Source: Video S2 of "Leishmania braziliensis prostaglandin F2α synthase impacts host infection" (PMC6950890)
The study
The authors examine this parasite enzyme, which belongs to the pathway making the lipid mediator prostaglandin F2α, in cultured promastigotes (the insect-stage form) and in infected mouse bone marrow-derived macrophages.

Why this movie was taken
To follow the enzyme in live infections. Antibody to it cross-reacts with macrophage molecules, so parasites were made that express it fused to mCherry (mChPGF2S). Macrophages were exposed to late-stationary-phase promastigotes for 2 h, washed, and kept at 33 °C and 5% CO2 in an imaging incubator. The movie is one merged panel: bright field in grey, with the fluorescence in cyan (the pseudocolour the paper's figures use for mCherry). Only the parasite construct carries mCherry. Parasites expressing mCherry alone are shown in separate movies. Imaging ran for up to 48 h; there are 108 frames, with no printed clock or scale bar, and the exact frame interval and start time are unsure.

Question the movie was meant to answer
Where is the tagged enzyme in infected cultures over the course of infection?

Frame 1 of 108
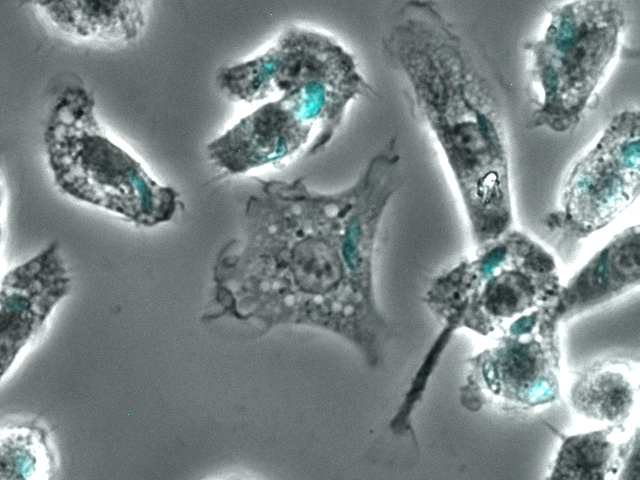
These bone marrow-derived macrophages already carry Leishmania braziliensis, so the movie opens after uptake. Macrophages normally engulf promastigotes into phagosomes that fuse with lysosomes. From other work, Leishmania survives in the resulting parasitophorous vacuole by turning into small, round amastigotes with a short flagellum (PMC9505065). Its prostaglandin F2α synthase is a reductase that makes the lipid mediator PGF2α. Because only the parasites carry mChPGF2S, mCherry shows where the tagged protein is: kept in the parasite, or released into the vacuole or host cytoplasm. It does not report enzyme activity or PGF2α.

Most macrophages in view hold one to a few labelled bodies. Many are spindle-shaped and trail a long, faintly labelled flagellum, so these parasites are still promastigote-like. The body beside the nucleus of the flat, spread macrophage has flagella leaving in opposite directions, which suggests two parasites lying on top of each other. The tagged enzyme fills body and flagellum, as a soluble protein would; mCherry alone does the same in the paper's control movie, so this filling is not special to the enzyme. Most host cytoplasm shows no clear signal. The lower macrophage of the cluster holds several parasites, some bent, and a faint haze near its nucleus that could be out-of-focus parasites or released protein. The hosts look alive, with ruffled edges, long processes and many phase-bright vacuoles, though vacuoles alone do not prove infection.

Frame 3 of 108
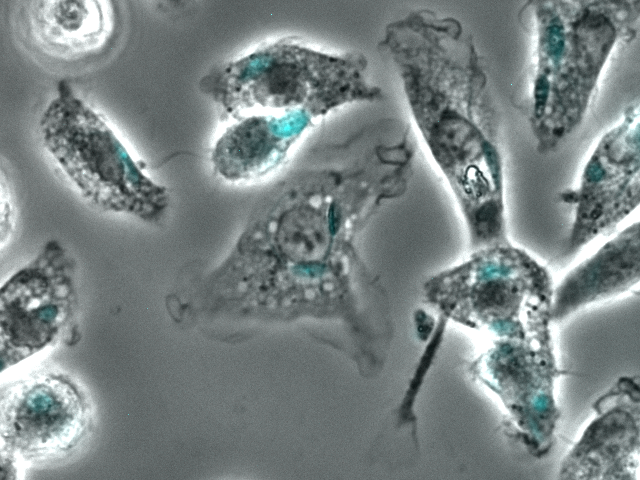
The macrophages keep crawling and reshaping while mChPGF2S stays concentrated in the parasites they carry. The lower macrophage of the cluster rounds up, then spreads again, and its diffuse glow resolves largely into separate bodies, one compact and bright and others slender or bent. At this point its parasites are still distinct, so the earlier haze was probably mostly out-of-focus signal from a thickened cell.

The flat macrophage first showed one labelled body beside its nucleus; now a second lies under the nucleus, and each has its own flagellum. Two overlapping parasites have therefore been moved apart, perhaps by vacuole transport along host microtubules or by the host's own shape change, and no division is needed. The long flagella show that conversion to amastigotes has not gone far here.

A small, dim, two-lobed labelled body without a visible flagellum has also appeared outside the cells, now next to the cluster's long process. It could be a damaged or expelled parasite or a cell fragment, so not all tagged enzyme is intracellular.

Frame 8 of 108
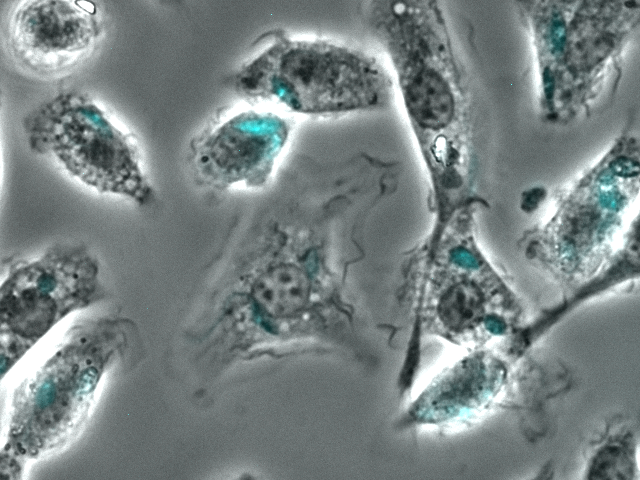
The lower cluster macrophage appears to break down its parasites during this interval. It still held separate elongated and compact bodies at frame 4; it then rounds into a thick, ruffling cell, and when it flattens at frame 8 only small bright beads remain in diffuse label. The total mChPGF2S fluorescence in the cell does not fall, so the label is redistributed rather than lost. The rounded phase hides the moment of change, and nothing here reports parasite viability, so lysosomal killing is likely but inferred.

Other infected macrophages carry intact parasites around the nucleus as cargo. In the flat macrophage the two parasites come together on one side of the nucleus, then separate to opposite sides. The upper cluster macrophage's two parasites lie close together at frame 4 and end on different sides of its nucleus. Vacuole transport along microtubules, or the nucleus turning and cytoplasm flowing, could do this; both counts hold.

The upper cluster parasites look short and oval, but flagella are still visible, so shape alone does not make them amastigotes. The bottom-left macrophage's glow resolves into two bodies as it spreads, one with a flagellum. The dark free body near the cluster remains only dimly labelled, unlike a healthy expressing parasite.

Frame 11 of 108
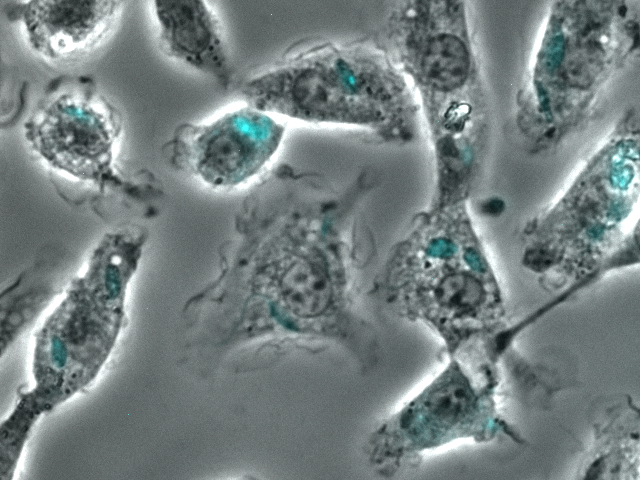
Label in the lower cluster macrophage is now mostly outside any recognisable parasite. The host has spread enough to show its nucleus, and mChPGF2S fluorescence fills the surrounding cytoplasm, leaving the nucleus dark, with only a few bright specks near one edge. Thickness or intact out-of-focus parasites explain this poorly, so leakage from broken parasites is the likeliest reading, although the signal could lie in many small vesicles and could include mCherry cut from the enzyme. In other lysosome work, mCherry was released from its fusion partner (PMC3931630).

Elsewhere, hosts reposition intact parasites around the nucleus. In the upper macrophage of the cluster, the parasite that had moved below the nucleus travels back up along its side to rejoin its partner. In the elongated macrophage above the flat cell, the single flagellated parasite passes from one side of the nucleus to the other. Vacuole transport on microtubules or nuclear rotation could do this; counts hold, so no division is evident. The flat macrophage keeps a slender parasite with a long, wavy flagellum.

In the macrophage at the right, label outlines rounded, dark-centred structures, perhaps crowded parasites or vacuoles. The dim free body drifts to the cluster.

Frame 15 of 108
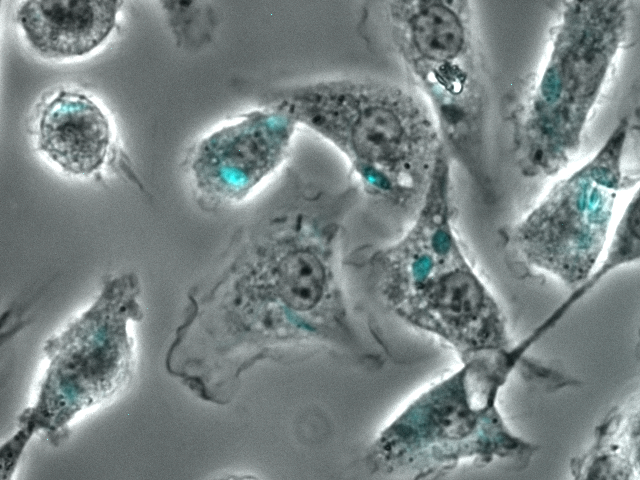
One of the flat macrophage's two parasites is falling apart. The body above its nucleus turns ragged at frames 12–13, loses its flagellum and is a cluster of crumbs by frame 15, while faint diffuse label begins to show around the nucleus. Digestion in the vacuole is the likely cause, although no viability marker is present. The other parasite in the same cell stays slender with its long flagellum, so fates differ even within one host.

The dark-centred structures in the right-hand macrophage resolve into several narrow, labelled parasites lying side by side in a phase-bright space, with a bundle of flagella trailing from them, probably in one shared vacuole or closely apposed ones. Because the cell is thick there, they cannot be counted reliably, and division is not shown.

The upper cluster macrophage draws out a narrow neck, and its two oval parasites shift from side by side to nearly in line along it, their flagella pointing opposite ways. In the macrophage above the flat cell, the parasite moves to the cell's lower edge as the cell arches.

The lower cluster macrophage narrows and spreads again without its haze condensing into parasites, which supports dispersed label. The free body drifts toward the right-hand macrophage and is lost from view; uptake was not seen.

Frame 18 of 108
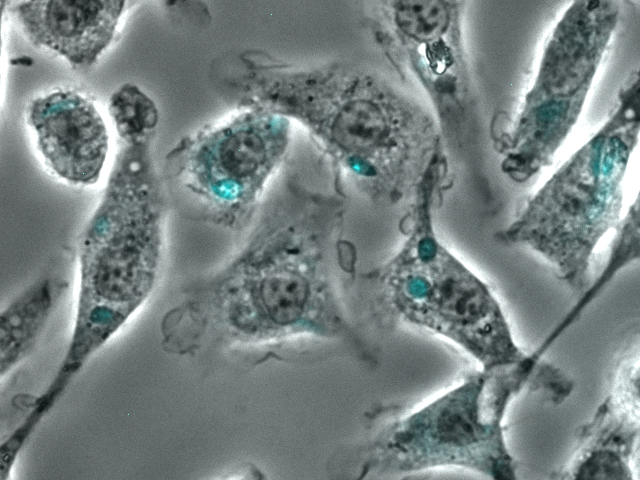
The bottom-left macrophage is migrating, and its parasites travel with its nucleus. It pushes a ruffling front toward the round infected macrophage and stretches a long tail behind, probably through actin-driven protrusion with slower rear detachment. As it thins, its two hazy mChPGF2S patches sharpen into two compact bodies, one ahead of the nucleus and one behind, the rear one trailing a flagellum. The haze in this cell was therefore mostly out-of-focus parasites.

In the upper cluster macrophage, the parasite nearer the nucleus now looks almost round, but both parasites still have long flagella, so this is a rounded body or an end-on view rather than a finished amastigote. The flat macrophage draws in its broad lamella; its broken parasite is down to specks, while its slender parasite shifts along the underside of the nucleus with its flagellum stretched out.

The lower cluster macrophage is the exception: its nucleus is dark and clear, yet label spreads all around it with specks but no intact body. Released label, in the cytoplasm or in many small vesicles, fits best. Host autofluorescence alone is unlikely, because this glow appeared in a cell that had just lost its distinct parasites.

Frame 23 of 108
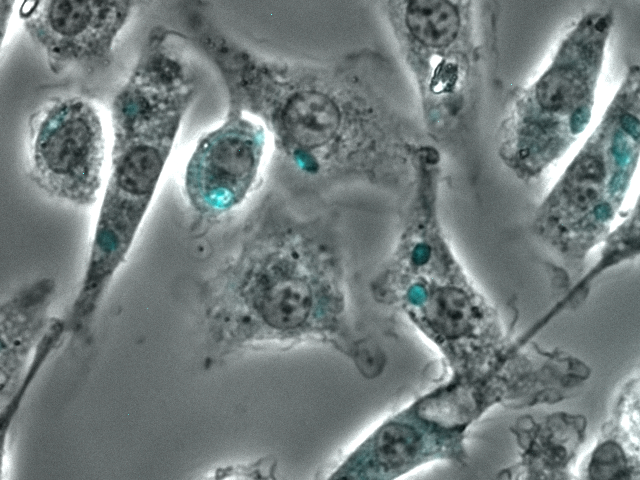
The flat macrophage's remaining parasite breaks up. It is still slender and flagellated at frame 18, but by frame 20 it has collapsed into a few fragments beside the nucleus. Diffuse label in this thin, spread cell is now about twice what it was while both parasites were intact, and it leaves the nucleus dark, so host thickness is a poor explanation; killing with leakage of tagged protein is the likely one.

In the right-hand macrophage, a compact round body of mChPGF2S now stands apart from the narrow, crowded group, perhaps in a separate vacuole or exposed as the host thins. No parasite was seen dividing. The neighbouring upper-right macrophage likewise shows one compact body amid fainter label.

The bottom-left macrophage squeezes between two rounded neighbours, still carrying one parasite ahead of its nucleus and one behind. The macrophage to its right keeps one very bright parasite whose flagellum, a thin labelled arc, wraps around the host nucleus. In the upper cluster macrophage both parasites keep flagella while their bodies vary between oval and round, so rounding here is not conversion.

The lower cluster macrophage keeps label throughout its cytoplasm with its nucleus in clear view.

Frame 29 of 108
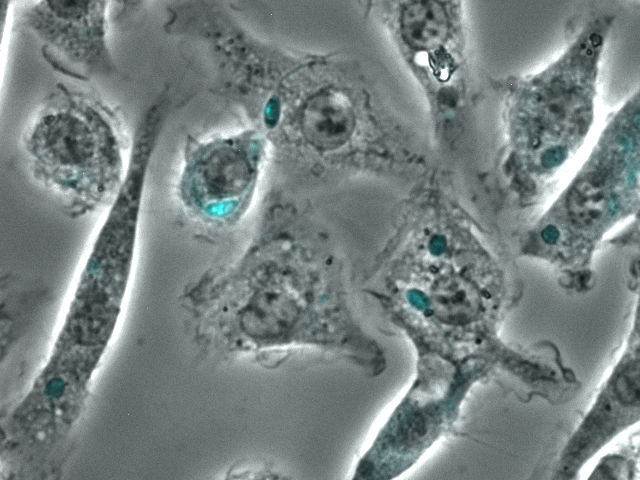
The far-left round macrophage loses its parasite as an intact cell. Through frame 27 it held a slender, flagellated parasite curved around its nucleus; by frame 29 this has collapsed into a clump and specks, with faint diffuse label in the host. The flat macrophage likewise shows only small labelled specks where its fragmented parasite lay. Digestion of the parasites is the likely process, although only label and shape are seen.

The bottom-left macrophage reverses its polarity. Its long tail thickens and ruffles into a new front, while the end squeezed between its neighbours narrows into the tail. Rebuilding actin at the old rear would do this. The nucleus and both parasites go along: the leading parasite stays compact and still has a flagellum, while the other looks smaller and fainter.

In the upper cluster macrophage, which broadens, the round parasite beside the nucleus turns oval again, so its roundness was orientation. Both parasites remain flagellated, slightly farther apart, without division. In the elongated macrophage above the flat cell, the flagellated parasite moves from beneath the nucleus to the cell's side, keeping its bright spot of mChPGF2S. The lower cluster macrophage keeps its diffuse label as it elongates.

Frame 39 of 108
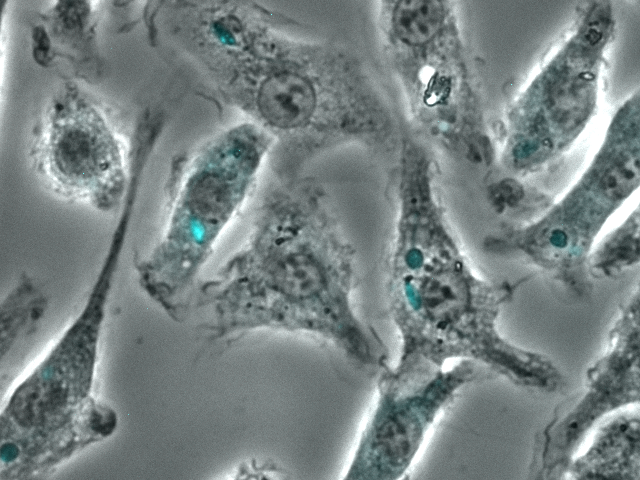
Conversion to amastigotes is still not evident in most hosts. In the upper cluster macrophage, the parasite farther from the nucleus stays round while its host narrows and ruffles, but it keeps a flagellum, and its oval partner keeps a long one; the count stays at two. The right-hand macrophage's compact body is different: it is round, phase-dark and shows no flagellum. That fits an amastigote, though a condensed, dying parasite could look the same. A second labelled body draws up against it by frame 33 and stays close; it approaches from within the host, so this is not division.

The macrophage above the flat cell carries its flagellated parasite away from the nucleus into an extending arm, so parasites are not held perinuclear. The bottom-left macrophage moves on behind its new front, stretching its old front into a thin tail.

The round macrophage with the very bright parasite elongates, showing diffuse label around concentrated mChPGF2S, with the flagellum still curved around its nucleus. The far-left macrophage and the flat one, whose parasites have fragmented, keep diffuse label and specks. The macrophage above the flat cell, with an intact parasite, shows almost none. Haze thus goes with parasite breakdown more than with infection itself.

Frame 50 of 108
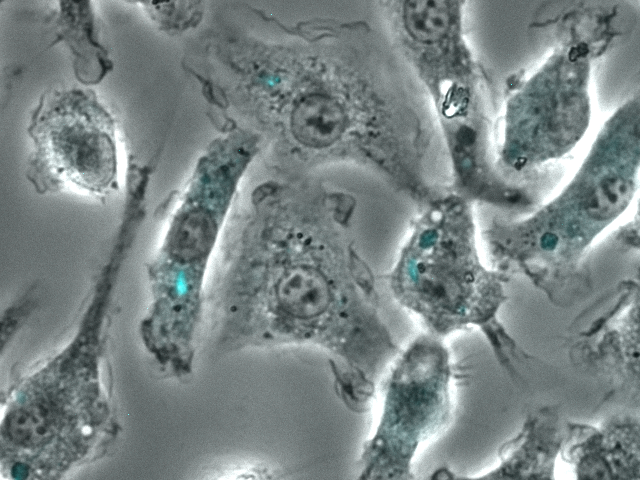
The upper cluster macrophage withdraws its neck and long arm into a compact body, probably by actomyosin contraction, bringing its two parasites side by side before they separate again. Both still have flagella. The longer one curves beneath the nucleus and ends in a bright bead, which is the labelled speck seen there; mChPGF2S gathers at the flagellar tip, perhaps as the flagellum begins to break down. Faint diffuse label is just becoming visible in this host.

Other parasites lose their shape. In the macrophage above the flat cell, the flagellum fades from view by about frame 50 and the body shortens, which could be early conversion or decline. Beside the right-hand macrophage's round body, the second labelled body becomes rod-like, then smears out and is gone by frame 47, leaving the round one alone in that part of the host amid stronger haze. In the elongated macrophage the flagellum around the nucleus is also no longer visible, though its parasite body stays bright.

The lower cluster macrophage retracts, leaving thin fibres. Its haze fills the granular cell body but is nearly absent from the rounded end, as expected for label confined to where cytoplasm or organelles lie. The flat macrophage stays spread with specks only.

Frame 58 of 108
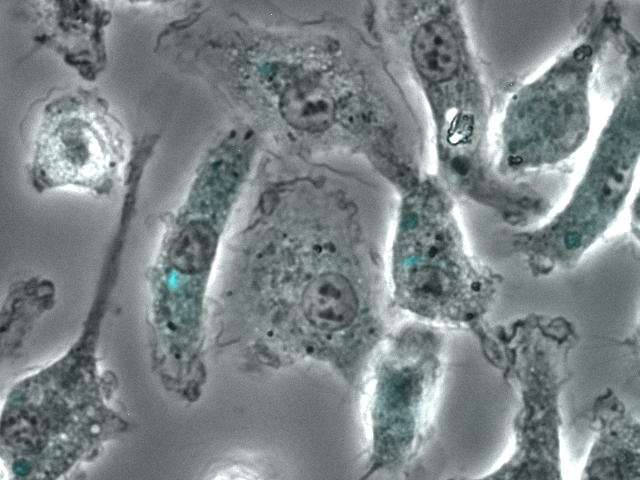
The upper cluster macrophage rearranges its nucleus and parasites while one parasite's flagellum shortens. The bead-tipped flagellum that ran beneath the nucleus swings up the side and is drawn in along the nuclear upper edge, so the narrow mChPGF2S arc there at frame 58 is this flagellum, not a third parasite. The other parasite keeps a faint flagellum, and both bodies stay oval or elongated. From other work, flagellar shortening accompanies conversion to amastigotes (PMC9505065), but a dying parasite would also lose its flagellum, and the diffuse label slowly growing in this host favours damage.

In the macrophage above the flat cell, the labelled body becomes small and irregular and loses more than half its brightness. The host is thin and spread, so defocus is a weak explanation and degradation a good one. The upper-right macrophage's labelled rod also shrinks away. The right-hand macrophage's compact parasite stays round and equally bright as its host moves.

The lower cluster macrophage stretches, then shortens, keeping its haze out of the pale end. The far-left macrophage is thick too but its haze is clearly weaker, so thickness alone does not set haze; how much parasite material each host received may matter.

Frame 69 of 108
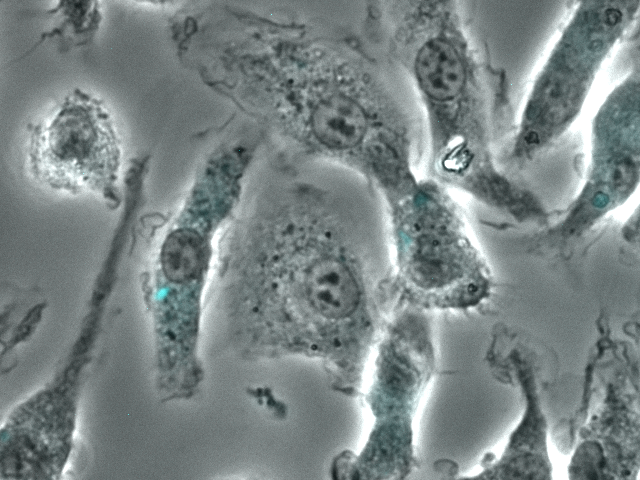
Several hosts are losing their parasites while others keep them. In the macrophage above the flat cell, the mChPGF2S body shrinks to a faint speck beside the nucleus while diffuse label in this thin host has risen to more than twice its level when the parasite was intact. Lysosomal killing with spread of tagged protein fits best.

In the upper cluster macrophage, both flagella disappear from view early in this interval. The brighter parasite swings from above the nucleus to the cell's side, then becomes an irregular double patch at about half its former brightness, while diffuse label in the host increases. This points to deterioration more than tilt; its partner persists but is also dimmer. This host also pulls away from its lower-right neighbour, drawing their contact into a thread that disappears, with no visible parasite transfer.

The right-hand macrophage's parasite stays round and almost as bright as before, and the elongated macrophage's stays bright, so bleaching of the whole field cannot explain the losses. The lower cluster macrophage develops a waist and briefly a phase-bright vacuole, while its haze remains mainly in granular cytoplasm.

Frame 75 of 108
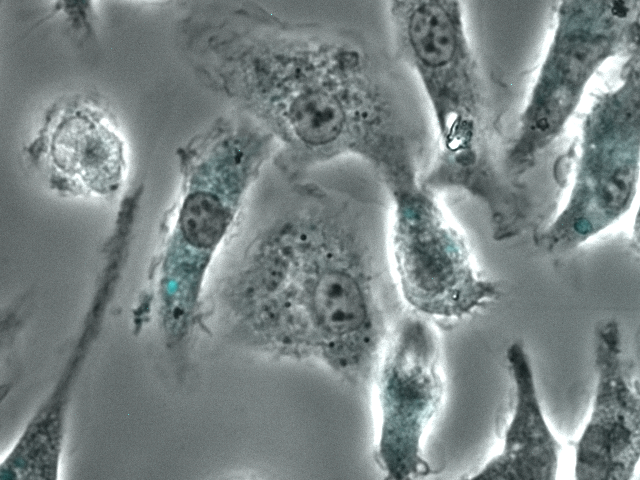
The upper cluster macrophage is still carrying both labelled bodies, and the irregular one travels as a single unit. It passes over or under the nucleus from one side of the cell to the other, while its partner stays near the narrow neck. Vacuole transport or nuclear rotation could do this. The moving body remains dim, angular and without a flagellum, and diffuse label continues to build up in the host, so movement shows it has not been dispersed but does not show that the parasite is healthy.

The elongated macrophage shortens and its bright parasite shifts away from the nucleus, looking more compact, which could be rounding, shrinkage or tilt. The right-hand macrophage's parasite stays round near the cell's end, without a flagellum and with steady label, and is still the best amastigote candidate. The bottom-left macrophage carries two labelled bodies, a larger and a smaller one.

The macrophage above the flat cell keeps only a last faint speck amid weak diffuse label as it ruffles and forms transient phase-bright vacuoles, probably macropinosomes. This favours lasting parasite loss over a brief focus shift.

The lower cluster macrophage retracts, and its haze still stops short of the pale end.

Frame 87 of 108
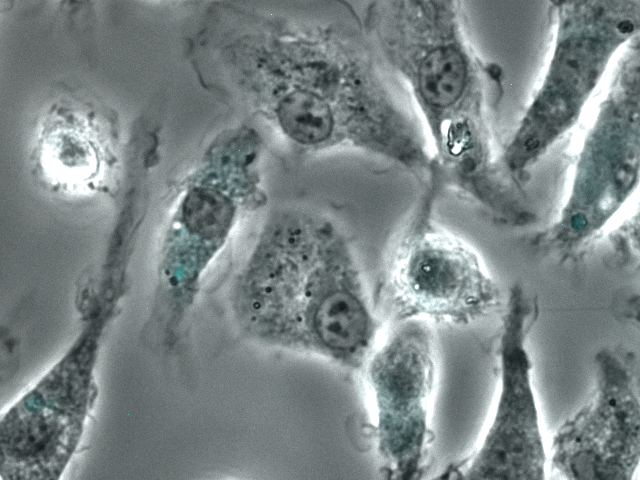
The upper cluster macrophage contracts into a rounded, phase-bright body, leaving a thin strand to its upper neighbour, probably through actomyosin tension on a remaining adhesion. Its two mChPGF2S bodies are visible on opposite sides to about frame 79; one then fades, the other lingers near the neck to about frame 86, and only a dim spot remains at frame 87. Diffuse label has risen gradually as the bodies lost brightness. Thickening adds to the haze and blurs the bodies, so killing is likely but not proven by this interval alone.

The elongated macrophage's parasite moves back toward the nucleus and becomes dimmer, consistent with decline. The right-hand macrophage's parasite stays round, sharply bounded and nearly as bright as before, still the best amastigote candidate.

The bottom-left macrophage advances back along its thin process, which begins to ruffle and thicken. It carries two labelled bodies beside its nucleus, and a flagellum trails from this pair, so a promastigote-like parasite still persists there.

In the lower cluster macrophage, haze moves toward the formerly pale end along with granular cytoplasm, so label lies wherever that cytoplasm does. The flat macrophage and the one above it regain no parasite.

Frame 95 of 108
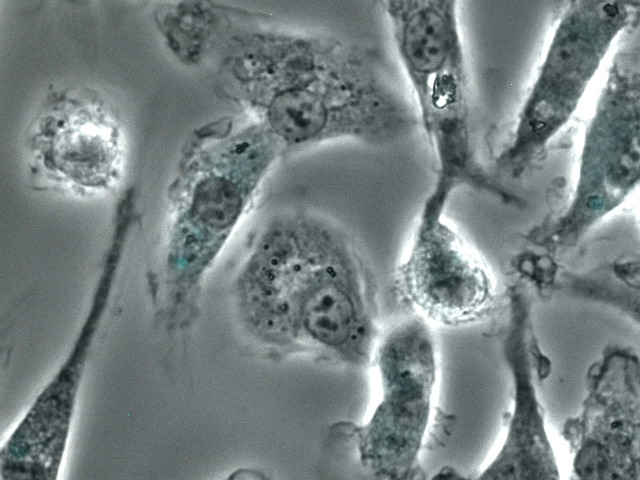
The bottom-left macrophage does not hold its new front. Its process ruffles and briefly fills with granular cytoplasm, then thins again as the cell body withdraws. Its two labelled bodies behave differently: the larger, with a flagellum beside it, stays close to the nucleus, while the smaller runs ahead into the process by frames 91–92 and then returns, probably carried by cytoplasmic flow or vacuole transport. They therefore lie in separate compartments or separated briefly.

The upper cluster macrophage remains contracted, and its strand thickens into a tapered neck. Its nucleus becomes visible as a dark area in diffuse label, and two small labelled spots appear at frame 95, one in the neck and one at the flank. They are far dimmer than the earlier parasites and are probably shrunken remnants.

The right-hand macrophage's parasite moves inward from the cell's edge and looks paler in bright field, but its label is unchanged, so this is focus rather than damage. The elongated macrophage keeps a bright mChPGF2S patch at its far end amid granular haze.

The lower cluster macrophage forms a phase-bright vacuole, probably a macropinosome, that excludes label and then disappears. Haze now occupies both ends, following the cytoplasm. The flat macrophage and the one above it still show no parasite.

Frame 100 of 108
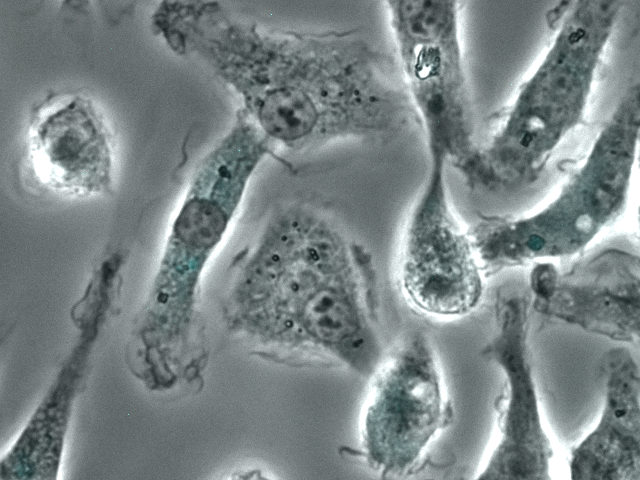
The right-hand macrophage is polarizing toward the upper cluster macrophage and carries its parasite into the advancing arm. Its ruffling front, probably driven by actin assembly, extends until it reaches that neighbour's flank. The parasite stays single, round and just behind the front, without a visible flagellum and with steady label. Persistent roundness through this movement strengthens its amastigote candidacy, although an inert, condensed parasite would also be carried unchanged. The host's fainter haze thins out in the ruffling front, so cell thickness probably contributes.

The elongated macrophage stretches and pushes out a ruffled end. Its label ends nearer the nucleus as one larger and one smaller spot, consistent with a shrinking parasite and a fragment.

The upper cluster macrophage's neck thins again. One small labelled spot stays in the neck, while the one at the flank is last seen at about frame 98. Its granules become clearer without either parasite body reappearing, which makes loss more plausible than concealment. The lower cluster macrophage shortens and forms a phase-bright vacuole that stands out as a gap in its haze.

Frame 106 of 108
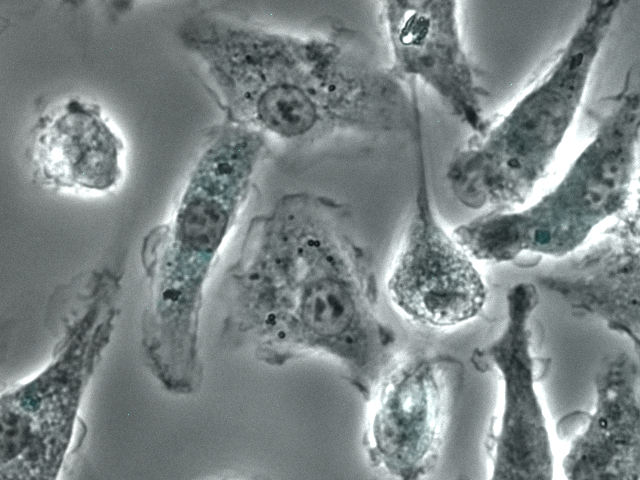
The bottom-left macrophage is trying its process again as a front. Ruffles build at the tip while granular cytoplasm, its labelled bodies and then the nucleus move up behind it. Two bodies lie close together ahead of the nucleus, a larger and a smaller one, and a thin labelled flagellum still extends from them, so a flagellated parasite has persisted here to a late stage with its label.

The right-hand macrophage keeps its front against the upper cluster macrophage, with its single parasite still round and sharply outlined by mChPGF2S. It remains the best amastigote candidate, and label stays concentrated there despite surrounding haze.

The upper cluster macrophage's neck is drawn into a fine thread as its upper neighbour withdraws, probably a persistent adhesion under tension. The small labelled spot in the neck fades from view by frame 106, and the cell is left with diffuse label only, although its base spreads and shows internal structure. This makes loss of both parasites likely.

The elongated macrophage retains only small labelled spots beside its nucleus, consistent with degradation. The lower cluster macrophage rounds up and its haze varies with its shape.

